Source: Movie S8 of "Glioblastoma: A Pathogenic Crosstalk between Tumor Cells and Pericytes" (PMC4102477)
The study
The authors place human glioblastoma cells with mouse brain tissue or with isolated mouse brain pericytes (contractile cells that normally sit on the outside of capillaries), film them live, and test what the small GTPase Cdc42 in the tumour cells does in their interaction.

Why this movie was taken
It is part of the test of Cdc42 knockdown in co-culture. U87 glioblastoma cells were treated with siRNA against human Cdc42, loaded with far-red dextran (magenta), and added to pericytes, which were not given this dye, on a laminin-coated deformable silicone sheet. Grey is transmitted light (DIC); cells that pull on the sheet can wrinkle it. Single panel, confocal, one frame every 10 min for 8 h; no clock or scale bar is visible in the frames supplied. The authors added the arrows: yellow arrows mark a U87 cell, white arrowheads one pericyte, white arrows a second pericyte; yellow and blue arrowheads mark further points of interest.

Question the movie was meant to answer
How do pericytes and Cdc42-depleted glioblastoma cells behave towards each other over several hours, and what becomes of each?

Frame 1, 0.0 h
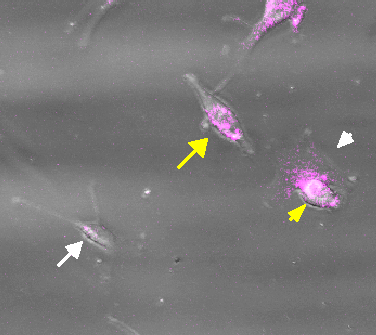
This co-culture pairs two motile cell types on a laminin-coated sheet. The U87 glioblastoma cells carry far-red dextran, an inert sugar that usually collects in endosomes and lysosomes. The pericytes are contractile cells that support and narrow capillaries, and in other settings they can also take up debris. Cdc42 normally organises actin at the cell edge, helping to build filopodia, set polarity and steer protrusions towards targets. Its depletion tests whether the tumour cell needs it to engage a pericyte, and how the pericyte responds if engagement fails.

At the start, the marked U87 cell is attached and spindle-shaped, with a process at each end and dextran packed in granules around its middle. It is therefore still elongated despite the siRNA, although knockdown cannot be judged cell by cell here. A thin process links it to, or at least overlaps with, a heavily loaded neighbour. The second pericyte lies apart, extending slender processes, and already holds a little dextran. The first pericyte is thinly spread, with dextran puncta scattered across its area around a bright, compact body. Since pericytes were not loaded, this label probably came from tumour cells by uptake of released dye or cell material, though an overlying U87 cell is possible. No sharp wrinkles radiate from any cell, so strong pulling is not evident.

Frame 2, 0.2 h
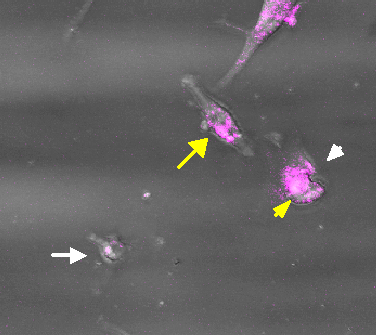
Both pericytes pull in within one 10-minute interval, while the marked U87 cell barely changes. The second pericyte has lost its long slender processes and drawn up into a small rounded body with one short stub, its dextran now gathered in a bright clump. Collapse this fast suggests actomyosin contraction with loss of adhesion rather than slow disassembly; early detachment or injury could look the same. It has no visible contact with a tumour cell, so touch is unlikely to be the trigger.

The first pericyte's scattered puncta have drawn into a denser mass around the bright body, whose outline is now notched. This fits spread cytoplasm retracting and carrying its vesicles inward, though an overlying U87 cell remains possible. A small flap has appeared between it and the marked U87 cell, but the two do not touch.

The neighbouring tumour cell's process is thicker, with dextran farther along it, and now ends just short of the marked cell, so any earlier contact was probably brief.

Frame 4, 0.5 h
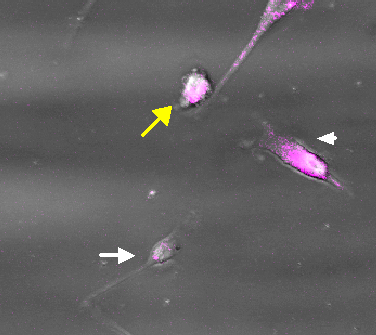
The marked U87 cell abruptly loses its spindle shape. After staying elongated for the first 10 minutes, it rounds up within the next 10, withdrawing onto the end farther from the first pericyte and gathering its dextran into a thick, bumpy-edged body. The neighbouring tumour cell's process reached it just beforehand, so contact-triggered cortical contraction is possible. Mitotic rounding or early death could look the same, and one event cannot separate them.

The second pericyte re-extends processes, then stretches and moves toward the other cells, drawing out a long, thin tail. Its earlier collapse was therefore a reversible retraction, not lasting detachment or injury, and its cortex has re-polarised for migration.

The first pericyte first spreads a thin, dextran-dotted fan, then narrows into a spindle with its broad, thin end facing the U87 cell's former position and a dextran-containing tail behind. This suggests polarisation in that direction, but it does not touch the marked cell.

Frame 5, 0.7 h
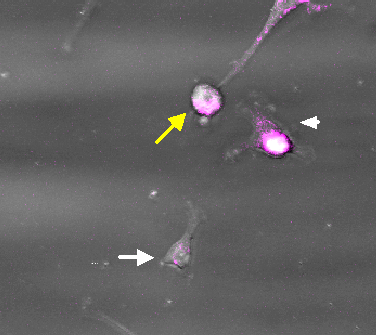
The marked U87 cell stays rounded, but its surface calms. The bumps of 10 minutes ago have smoothed into a nearly even sphere with one small bleb, and dextran is concentrated on one side. A cortex regaining even tension around an intact membrane would look like this, which weakens the case for ongoing apoptotic blebbing. Mitotic rounding and simple loss of adhesion remain possible. The cell has also shifted toward the first pericyte, and the neighbouring tumour cell's process still meets or overlaps its edge, so it may be pulled or nudged rather than crawling.

The first pericyte closes most of the remaining gap. Its rear tail is largely withdrawn, its heavily labelled body is compacted and carried forward, and thin dextran-dotted protrusions splay ahead, one toward the U87 cell. They do not visibly touch.

The second pericyte releases its long tail and extends a broader front process toward the other two cells, completing a cycle of protrusion and rear retraction. Both pericytes now approach, though attraction to the tumour cell is unproven.

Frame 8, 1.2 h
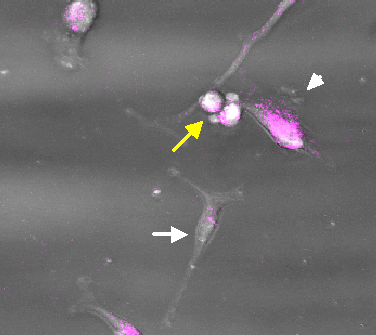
The marked U87 cell probably divides. It stays round for about 30 to 40 minutes, then splits within 10 minutes into two similar, dextran-filled bodies flanked by small blebs, each roughly a third to a half of the parent's estimated volume. The split into a matched pair makes mitotic rounding more likely than the contact-triggered contraction suggested earlier. The round cell also had a small dark centre, but it spanned only about a quarter of the cell's width, narrow for a spindle, and was dark in transmitted light too, so it does not identify mitosis. Without a chromatin marker, apoptotic fragmentation remains possible. If Cdc42 is depleted here and this is division, the loss does not prevent it; in bronchial epithelial cells, Cdc42 depletion makes mitotic cells round up and detach more strongly (PMC5505699).

The first pericyte spreads a broad fan toward the tumour cell, then narrows into a spindle whose tip reaches the nearer daughter, their first apparent contact. The split also carries that daughter toward it, so both close the gap.

The second pericyte advances behind a forked front and again draws out a long tail. The neighbouring tumour cell's process now seems to pass beneath the dividing cell, emerging on its far side with dextran.

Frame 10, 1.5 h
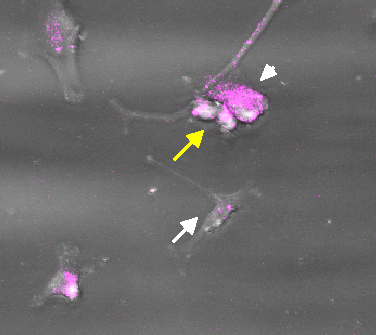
The first pericyte moves from tip contact to a broad embrace of the dividing tumour cell. It first stretches, its front held at the nearer daughter while its tail lengthens and vesicles spread along its body. Within the next 10 minutes the tail is withdrawn and the body draws up against both daughters, reaching the neighbouring tumour cell's process. A gripping front followed by actomyosin contraction and rear release would produce this stretch-and-snap; the daughters barely move, so the pericyte does most of the travelling. The daughters remain distinct, so engulfment is not shown.

The daughters stay round and blebbed at first, then become elongated and less refractile. This fits early respreading after mitosis and modestly favours division over death, though pressure from the pericyte could also deform them.

The second pericyte withdraws its tail, and one front branch thins to a thread as its body shifts toward the other. One protrusion is apparently winning, but the cell has not reached the cluster.

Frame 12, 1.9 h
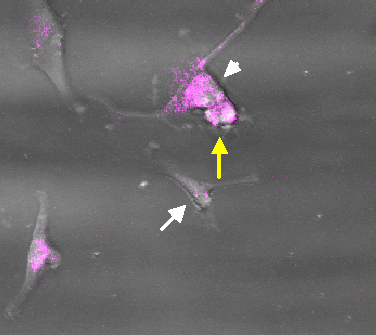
The first pericyte turns its contact with the tumour cell into closer wrapping. It spreads a thin, dextran-dotted fan across the neighbouring tumour cell's process while its body shifts the same way, past the two presumed daughters. One daughter first becomes round and refractile beside it; then two bright bodies sit pressed together at the pericyte's opposite end. The daughters have probably been gathered by adhesion and pericyte contraction rather than crawling there. Their borders now overlap the pericyte's, so engulfment is possible but unproven, and one bright body could belong to the pericyte itself.

This re-rounding weakens my earlier reading of post-mitotic respreading; death or loss of adhesion after the split is again plausible.

The second pericyte reverses its choice of front. The branch that had thinned to a thread widens and takes the body, the formerly favoured branch thins, and a long tail re-forms, then retracts within 10 minutes. The fronts evidently compete without a settled polarity, and this cell still makes no contact with the cluster.

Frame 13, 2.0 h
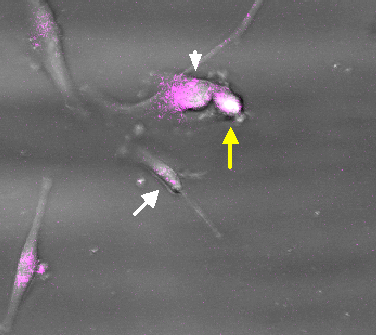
The first pericyte now holds the tumour material as one compact mass. The two bright bodies pressed together 10 minutes ago can no longer be told apart. In their place is a single smooth, highly refractile, dextran-dense ovoid with a small bleb at its tip. The daughters may be stacked or squeezed together, or one may now lie under or inside the pericyte. Such compaction leans toward rounding or death rather than post-mitotic respreading. A dextran-containing bridge runs from the pericyte's body to the ovoid, while the body lengthens and spreads away from it; this could be a gripping arm or an early phagocytic cup, but enclosure is not shown.

The second pericyte settles temporarily on one front. It becomes a spindle, shortens its side branch and trails a thin new tail, heading toward the first pericyte's far end rather than the ovoid.

Elsewhere, a dextran-loaded cell, probably U87, narrows a side bulge to a thin neck with dextran beyond it. If shed, such fragments could supply pericytes with label.

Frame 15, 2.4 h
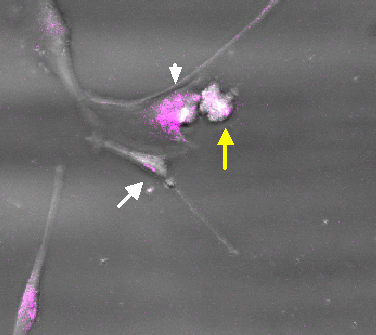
The marked tumour cell material loses its calm surface and blebs. The smooth ovoid first becomes two-lobed, then within 10 minutes swells into a knobbly cluster whose dextran is less concentrated. Vigorous blebbing of this kind fits apoptosis, but living cells that are rounded, poorly attached and strongly contractile also bleb, and two daughters pressed together could look the same. Membrane integrity was not tested, so death is possible rather than shown; healthy respreading is not what it is doing now.

The first pericyte keeps hold through its bridge, which pulls straight and then shortens, suggesting tension and contraction. Its body flattens, dextran granules fan out away from the tumour cell, and one small, highly refractile body stands out within or on it. This could be engulfed tumour material, but no enclosure is seen. The neighbouring tumour cell's process now runs beside the pericyte and appears to meet another elongated cell.

The second pericyte loses its side branch, broadens its body and extends a thin front toward that elongated cell, while its tail lengthens and beads at the base.

The other tumour cell's necked bulge merges back into its body, so my suggested shedding is not supported.

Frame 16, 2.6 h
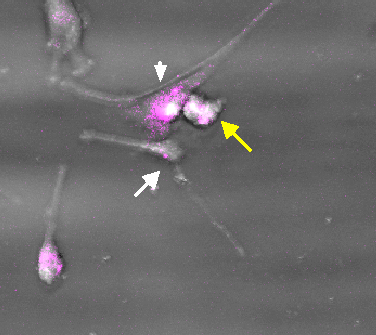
The first pericyte appears to tow the blebbing tumour material. Its bright inner body and the tumour mass both shift by a little more than half the width of the rounded U87 cell, away from where the mass lay, with their spacing unchanged, as expected for firm attachment and traction; the sheet itself hardly moves. The pericyte also spreads a dextran-dotted arm along the neighbouring tumour cell's process, past one side of the mass. This could be early wrapping, but a cleft still separates the two bodies, so engulfment is not shown. The mass compacts into fewer, coarser lobes, which either continued apoptosis or a calming cortex would produce.

The second pericyte's body shifts toward the first, whose lower margin now nearly touches it. Its beaded tail thins and may be detaching, while its front stays anchored.

The elongated cell met by the neighbouring process draws back with a ragged edge, leaving thin strands. Elsewhere, another U87 cell's body surges along its anchored leading process and rounds up behind it, probably through rear contraction. Cdc42 siRNA has therefore not abolished movement in this cell, if it is depleted.

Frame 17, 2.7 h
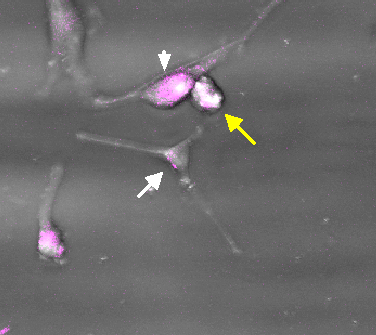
The first pericyte contracts sharply and carries the tumour material with it. Its spread, dextran-dotted margins draw in to a thick, smooth oval, withdrawing from the second pericyte, while the arm along the neighbouring tumour cell's process stays out. That arm probably anchors the cell while actomyosin pulls the body toward the process. The tumour mass moves the same way and turns, still pressed to the pericyte, which strengthens the case for adhesive towing. The mass is now a more compact ovoid with a distinct border, so it is not engulfed, and its blebbing has eased. A surface that calms again is less expected of apoptosis running to completion, so a living, gripped cell remains possible. The pericyte's refractile inner body blends into the thickened cell and may simply be its thickest part.

The neighbouring process frees its far tip, shortens and straightens, as if under tension.

The second pericyte sprouts a third process toward the mass without reaching it. Its tail is still joined to the body, so the detachment I suggested did not happen.

The migrating U87 cell's body advances again along its anchored process, leaving small remnants behind.

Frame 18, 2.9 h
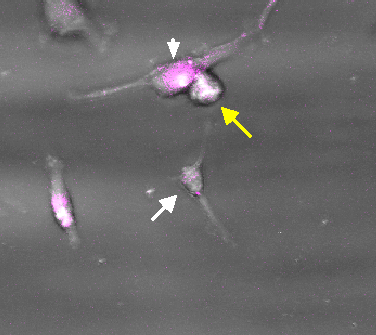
The second pericyte reverses direction again, with its body moving away from the long process that had been its front. That process shrinks to a faint stub within 10 minutes, while the tail I expected it to shed becomes shorter and thicker, so tension on a still-anchored tail probably pulled the body back. Its third process lengthens into a thin thread pointing at the tumour material, but stops short of it.

The first pericyte flattens slightly at its margins after its contraction and presses closer to the mass. The cleft narrows and dextran now bridges part of it, but the mass keeps its own refractile border, so adhesion is shown rather than engulfment. The long process re-extends its far tip and now seems to merge with the pericyte's tapered end, so part of what I called the neighbouring tumour cell's process may be the pericyte's own arm.

The migrating U87 cell again becomes a spindle as its body advances and its leading tip extends. It therefore recovers from rounding, unlike the marked cell so far.

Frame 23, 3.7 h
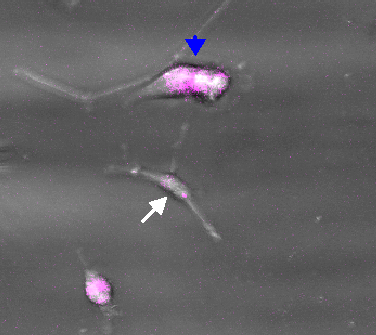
The first pericyte and the tumour material draw together under what looks like one shared outline. The mass blebs vigorously again and sheds small fragments while the pericyte first spreads and then contracts. Within about 20 minutes the cleft and the mass's separate border are lost, leaving one smooth, elongated, dextran-dense body, with the tumour part still distinguishable at one end. This is the strongest sign of engulfment so far, probably by actomyosin closing pericyte membrane over its target, dead or alive. Cell fusion or very tight apposition could look the same, since no membrane or pericyte marker is shown.

The second pericyte's thin process reaches the edge of the mass, or very near it, then shortens to a knobbed stub after the mass is pulled away. The cell stretches along its re-extended side front and tail instead, so any contact was brief.

The migrating U87 cell lengthens a process away from the others, slides its body along it and rounds up, still motile.

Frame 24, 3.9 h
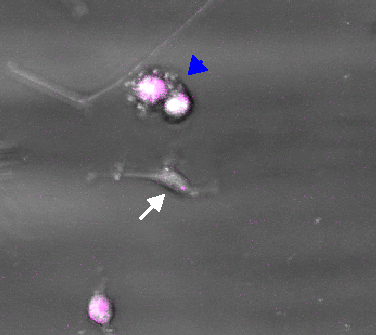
The shared body comes apart within one interval, so its contents were not stably engulfed or fused. Two rounded, dextran-rich bodies now lie side by side with a cleft between them, and which is which is genuinely unclear. By position, the one nearer the long process is the first pericyte. But it is ringed by small, dextran-poor blebs or fragments, and until now blebbing belonged to the tumour mass, which argues for the opposite assignment. The gap between images is long enough for the pair to have rotated past each other. If the ringed body is the pericyte, violent retraction that left cytoplasm behind would explain its ring; if it is tumour material, resumed blebbing would. The other body has become a smooth, refractile sphere, and the pair has shifted together, so they remain attached.

The long process now runs unbroken past the blebbing body, so it is more likely a separate cell's process than the pericyte's arm, as I suggested at 2.9 h.

The second pericyte pulls in its tail and its stub toward the mass, keeping one thin process. The migrating U87 cell keeps moving away.

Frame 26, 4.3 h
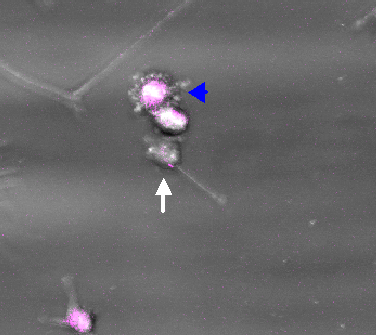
The second pericyte commits to the clustered pair, making a third, broad protrusion its front. It first spreads this thin sheet toward the smooth body while both side processes stay anchored and stretched. It then releases one process and contracts into a compact, rough-surfaced body close against the smooth body, trailing one taut tail. Sheet-like spreading followed by contraction and selective release would produce this. The smooth body, presumably tumour material, becomes oval and shifts a shorter distance to meet it, perhaps pulled by thin membrane spanning the gap. Contact is likely, but uptake is not shown.

The blebbing body, tentatively the first pericyte, keeps its crown of blebs for about 20 minutes without respreading, which favours death over a passing detachment. Dextran extends across its junction with the smooth body, so they remain joined or overlapped.

The long process straightens away from the blebbing body, further supporting its being a separate cell's. The migrating U87 cell advances again, leaving two processes behind it.

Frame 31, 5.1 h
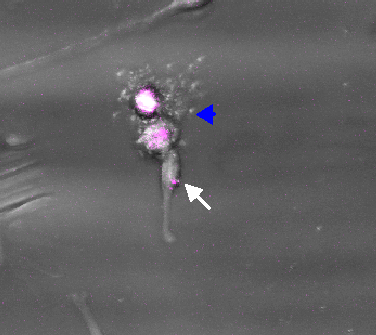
The ringed body at the far end of the cluster now breaks up, so it is probably dying, whether pericyte or tumour cell. Its crown of blebs loosens steadily into scattered, dextran-poor fragments, while its core shrinks into a smooth, dextran-dense sphere, losing about a third of its estimated volume in 50 minutes without ever respreading. Surface shedding and volume loss of this kind fit apoptosis and make reversible detachment unlikely. The adjoining body first stays smooth, then turns rough, less refractile and lower in concentrated dextran over the last 20 minutes. Degeneration could do this, but so could a rounded living cell that is loosening and starting to flatten.

The second pericyte stays healthy and confirms its contact. It releases its taut tail within one interval, anchors a broad process in a new direction, and presses its narrow front against the adjoining body, briefly running up its side. That body swings into line with it, suggesting adhesion and pull. The pericyte's dextran spot predates this contact, so it does not show uptake.

Wrinkles deepen far from the cluster, reporting strong traction there, probably by a cell out of view. The kinked long process straightens as a cell body appears along it, while the migrating U87 cell's body leaves view.

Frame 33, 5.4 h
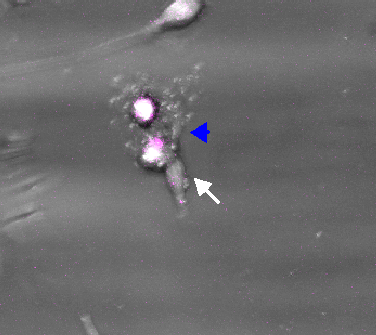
The second pericyte now reaches along the adjoining rounded body instead of merely pressing against it. Its narrow front extends up the body's flank as a thin strip ending among the scattered fragments, while its rear process loses much of its length within 10 minutes and stays short. A protruding front and contracting rear would do this, yet the pericyte's main body barely advances. The rounded body instead shifts slightly toward it and away from the dense sphere, suggesting an adhesive pull. The strip could start wrapping or clearance, or be the front of a cell about to migrate past, and it covers only one side, so uptake is not shown. The pericyte's few dextran puncta spread between body and rear without clearly increasing.

The rounded body compacts again and one side becomes smooth and highly refractile. Its surface is still changing from frame to frame, as a contractile living cell's would, so it cannot be called dead. The sphere stays condensed and never respreads.

The long process's owner slides into view as a teardrop-shaped body, strengthening its identity as a separate cell. The distant wrinkles shallow, so traction there is easing.

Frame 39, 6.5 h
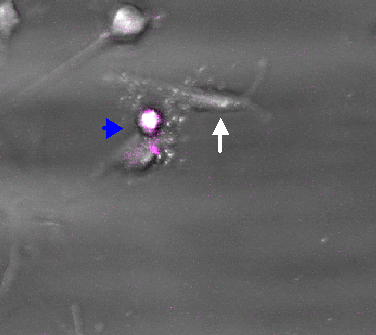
The rounded body beside the sphere is a living cell. It flattens from about 6.0 h, extends a thin process away from the fragments, and its concentrated dextran disperses into puncta. Respreading needs active actin assembly and adhesion. Which cell it is remains open. It now resembles the first pericyte at the start, with scattered puncta over a thin body, which would make the dense sphere the dead tumour cell. Equally, the body could be a surviving U87 daughter and the sphere the first pericyte, as position suggested when the pair separated at 3.9 h. With dextran in both and no pericyte marker, the frames cannot decide. The cell stays against the sphere, with dextran at their junction, but the sphere is not enclosed.

The second pericyte's reach was migration past this cell, not wrapping. It slips along the flank within about 20 minutes, then stretches into a spindle through the fragments and forks its far end. Its dextran signal becomes weaker rather than stronger, and many fragments remain, so clearance is not shown.

The separate cell's body slides along its taut process, while the distant wrinkles largely relax.

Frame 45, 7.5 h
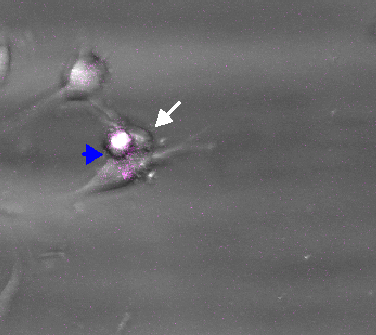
The second pericyte abandons its outward migration and returns to the condensed sphere. It first loses the fork at its far end and briefly stretches, then by 7.0 h its body has snapped back within one interval to lie rounded against the sphere. Its opposite process, still faintly anchored, probably held while actomyosin contraction pulled the body back. That process later thickens and meets the separate cell as this cell slides toward the cluster.

The lower cell, either the first pericyte or a surviving U87 daughter, lengthens into a spindle and extends a second process on its far side. Continued respreading confirms that it is alive.

The sphere, probably a dead cell, stays round, dextran-dense and unchanged in size, now flanked by both cells, with the second curving around one side. This could precede engulfment, but its outline remains distinct and the second pericyte gains no clear dextran. About half of the scattered fragments disappear between about 6.7 and 7.3 h, as the second pericyte is drawn back through them; uptake is plausible, but being swept up or detaching would look the same.

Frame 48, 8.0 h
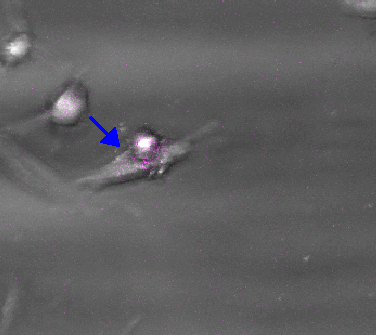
The condensed sphere is drawn onto the lower cell rather than merely lying beside it. From 7.7 h it moves over the body of the now longer, flatter spindle, and its cleft gives way to broad overlap rimmed with dextran puncta. A pericyte pulling a corpse in for phagocytosis would produce this, if the spindle is the first pericyte and the sphere the tumour cell. However, the sphere keeps a distinct, dextran-dense core and could simply sit on top, so neither uptake nor digestion is shown. Its brightest area halves within the last 10 minutes, which may reflect shrinkage, covering or focus.

The second pericyte's rounded body flattens by 7.8 h, and by 8.0 h it cannot be told apart from the spindle's broadened end. It probably respread along or under its neighbour; fusion is possible. Puncta now scatter there too, but their owner is unclear.

The separate cell loses its process to the cluster within 10 minutes and rounds without dying visibly. The sheet folds near the spindle's opposite tip, suggesting traction.

Over 8 h, pericytes stayed motile and repeatedly gripped material that probably came from the marked U87 cell. Without controls, Cdc42 loss cannot be named as the cause.

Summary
Two motile, contractile cell types met on a sheet that both could grip. Pericytes repeatedly protruded, anchored and contracted, releasing old adhesions as their bodies moved. The marked U87 cell began as a spindle, rounded by 0.5 h and probably divided at 1.2 h. The first pericyte touched the products then and embraced them by 1.5 h. The U87 material rounded, blebbed from 2.4 h and moved with the pericyte at 2.6–2.7 h, indicating adhesive towing. Its blebbing eased and returned, so blebbing alone does not show death. By 3.7 h the two shared one apparent outline, but at 3.9 h two bodies separated again, and their identities became uncertain. One kept a crown of blebs, fragmented and condensed from 3.9 h onward without respreading, so it probably died. The other stayed alive: it respread from about 6.0 h. The second pericyte joined at about 4.3 h, migrated past, and returned by 7.0 h. By 8.0 h the condensed, dextran-dense sphere overlapped a spread cell. Other U87 cells kept moving, so death was not universal.

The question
The movie answers partly. Pericytes approach, grip and drag the marked U87 cell (1.5 and 2.7 h), which resists little once rounded. One cell of the pair probably dies, but the frames do not settle whether it is tumour cell or first pericyte; only the second pericyte can be followed as alive almost to the end. The dense remnant ends on or inside a spread cell at 8.0 h. Engulfment is plausible but unproven, because no pericyte or membrane marker separates inside from on top. The authors' companion movie with Cdc42 inhibited in U373 cells is described by them as engulfment, and also shows dextran-bright cores within granular bodies. A review states that pericytes become macrophage-like and phagocytose tumour cells when tumour Cdc42 is inhibited (PMC10177553). By contrast, in a companion movie without stated Cdc42 inhibition, a U87 cell merges with a pericyte by passing it dextran-filled cytoplasm. These fit a pericyte attack here, but this movie alone has no control siRNA or pericyte-free culture, so the cause stays open.

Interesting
First, the pericytes carried unequal dextran loads at 0.0 h: much in the first, little in the second. The first may already have eaten or received tumour cytoplasm, although its bright body might be an overlying or engulfed U87 cell. Confidence is moderate. Pericyte-membrane labelling, optical sections and a pH-sensitive cargo dye would test this.

Second, the probable division came just before the pericyte seized the cell. In bronchial epithelial cells, Cdc42 depletion strengthens mitotic rounding and detachment, and lets dividing cells enter adherent neighbours, a process called mitotic entosis (PMC5505699). Something similar could make Cdc42-depleted U87 cells easy to take in, with the tumour cell contributing rather than only the pericyte. Confidence is low, from one cell of another type. Chromatin and caspase reporters, with and without pericytes or myosin inhibition, would test it.

Third, the second pericyte collapsed, re-extended and switched fronts repeatedly, even before contact. Competing anchored protrusions under tension may let it search without settled polarity. The behaviour is clear, the mechanism only probable. Traction maps and local myosin inhibition would test it.

